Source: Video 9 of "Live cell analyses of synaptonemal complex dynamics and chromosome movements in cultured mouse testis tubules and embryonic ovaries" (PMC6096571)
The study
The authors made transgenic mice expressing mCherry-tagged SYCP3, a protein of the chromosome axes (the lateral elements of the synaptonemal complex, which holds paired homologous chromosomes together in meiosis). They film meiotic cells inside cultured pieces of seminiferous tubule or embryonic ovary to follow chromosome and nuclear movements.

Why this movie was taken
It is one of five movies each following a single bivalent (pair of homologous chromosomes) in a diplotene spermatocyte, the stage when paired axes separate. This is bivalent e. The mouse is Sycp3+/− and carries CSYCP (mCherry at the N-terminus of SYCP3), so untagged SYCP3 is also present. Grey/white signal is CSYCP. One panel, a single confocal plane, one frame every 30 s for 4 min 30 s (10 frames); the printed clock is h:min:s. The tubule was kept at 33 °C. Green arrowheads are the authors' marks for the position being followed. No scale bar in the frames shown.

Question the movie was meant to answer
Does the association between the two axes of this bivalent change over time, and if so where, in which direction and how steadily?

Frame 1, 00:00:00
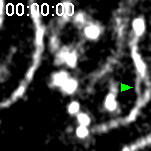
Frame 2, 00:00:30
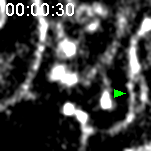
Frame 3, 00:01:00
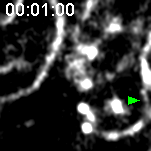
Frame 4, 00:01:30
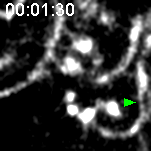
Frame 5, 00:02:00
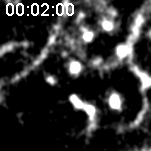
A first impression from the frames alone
Axis association fluctuates at one junction while the other holds. Seen: the loop lengthens at 0:30, looks shorter at 1:30, is shortest at 3:30 and longest at 4:00, then becomes narrow and poorly defined at 4:30. Nearly all the change is at the lower end, and the upper end stays at the foot of the thick stretch. Established: central-region loss in diplotene lets axes part, and crossovers keep homologs joined. Inference: one boundary is anchored (residual central region or a nearby crossover), while the other is only loosely associated and breathes within 30 s. That would be neither progressive unzipping nor whole-bivalent flexing. Tilt could mimic some of it.

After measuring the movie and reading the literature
Paired chromosome axes part and rejoin on one side
In one living mouse sperm-precursor cell, the gap between two paired chromosome axes lengthens and shortens within half a minute, almost all at one of its two ends; the paper already plots this gap going up and down, and a single optical slice cannot rule out that the pair was simply twisting.

The decisive tests, 3D tracing and markers of the central region and crossovers, cannot be run on a single confocal plane of one protein. What follows concerns one bivalent, with 7 of 10 frames traceable.

In diplotene the two homologous axes part, beginning in interstitial regions. The first reader saw a gap whose lower end opens and closes while the upper end holds. The gap measures about 1.05 um at 0:00, 1.69 at 0:30, 1.46 at 3:00, 0.76 at 3:30 and 2.33 at 4:00. Ranges are wide at 0:30, 3:00, 4:00 and 4:30, where crossings break the gap in pieces. Shortening at 1:30 is unresolved: my trace is short, but the outer axis is clipped, and the authors plot +0.89 um.

The upper end coincides with the thick stretch almost by definition, so I used two other landmarks. From a bright knot at the bend, the upper junction stays within 0.18 um (2.15-2.33 um) while the lower ranges over 0.99 um, in 5 of 7 frames. A bead on the right axis agrees in 6 of 7. The knot search window itself limits how far the first distance could vary. Tilt of the segment is thus a poor explanation. Twist is not excluded: the last frames look like a chain of loops, and gap length against lateral separation was uninformative (r=0.23, n=7).

In one of four other movies, Video 6, the telomere-side junction varies more than the other (CV 0.70 against 0.10, eye-read). But the chord across the gap barely changes (CV 0.09) and the end appears to rotate, so this is weak support. Videos 7 and 8 could not be tested. In Video 5 the authors themselves report one site progressing and another not.

The source paper already plots this bivalent's gap going up, below its start and up again (Fig 7f), calls it discontinuous desynapsis with resynapsis, and measured it in one XY plane. Agreement with my values (r=0.83) confirms the reading, not the biology. I did not find a comparison of the two ends.

A held boundary is reasonable: in fixed mouse spermatocytes, centromeres and nascent chiasmata desynapse last and keep SYCP1 (PMC3386176). Whether either lies here is unknown, so the anchor remains conjecture. I put real change of association at about 55% and twist or focus at about 40%.

The finding is mainly the paper's own, with one added detail: in this bivalent the change is nearly all at one end.

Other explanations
1. Rotation of twisted axes, so that superposed axes look joined (about 30%). For: one plane, chain of small loops, large changes of surroundings. A test of gap length against lateral separation was uninformative: r=0.23, p=0.62, n=7, so it neither supports nor excludes this. Against: the upper junction stays within 0.18 um of a fixed distance from the knot; a rotating rigid helix might be expected to shift both visible crossings (inference). Not excluded.
2. Focus loss or tilt at the lower bend (about 10%). For: dim, broken lower region at 4:30. Against: knot to upper junction, measured across this very region, is nearly constant in 5 of 7 frames; at 3:30 the closed part is sharp.
3. Landmark artefact: the thick foot is circular by definition. Reduced by two other landmarks; their identity between frames is inferred from spacing, and choosing a knot 33-46 px from the upper junction limits how much knot-to-upper could vary (at most 0.76 um), so its 0.18 um range is partly favoured by the search.
4. Progressive unzipping: not favoured; the gap falls to 0.76 um at 3:30 and then rises to 2.33 um.
5. Whole-bivalent flexing without change of association: not excluded without 3D.
6. Repeated or spliced frames: none seen; 5-8% saturated pixels affect brightness more than split position.

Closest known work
Nearest: PMC6096571 (source; passages, Figs 5 and 7 opened). Same bivalent, same fluctuation, same single-plane measure. Left as new: only that the change in e is nearly all at the lower end. PMC3386176 (opened, passages): fixed mouse spermatocytes; centromeres and nascent chiasmata are the last sites to desynapse and retain SYCP1, a basis for a stable boundary; no live dynamics. PMC3386160 (opened, passages): persistent centromere pairing and SC components in fixed diplotene spermatocytes. PMC9939684 (opened, passages): live yeast Zip1-GFP assembly and disassembly, including abortive disassembly; different organism and marker, not back-and-forth axis contact. PMC8448346 and PMC6596450: search summaries only, not opened.

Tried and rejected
Brightness as a test for superposed against joined axes: not attempted because of saturation. Gap length against lateral separation: uninformative (r=0.23, p=0.62, n=7). Thick stretch as a length control: failed in two frames, where it ran into the next bright blob (54 and 57 px). First jitter run crashed at frame 10; repeated successfully in a check. Frames 3, 5 and 6: not traced. Video 6, ten frames, eye-read points: upper junction to blob CV 0.10, lower junction to telomere CV 0.70; the latter follows the authors' curve (r=-0.95), but the upper distance also correlates (r=-0.56) and the chord between junctions hardly changes (CV 0.09), with a bead pair at the telomere in some frames, so tilt or rotation of that end is plausible and weakens it as a repeat. Videos 7 and 8: enlarged, not measurable for both ends. Searches found no closer report.

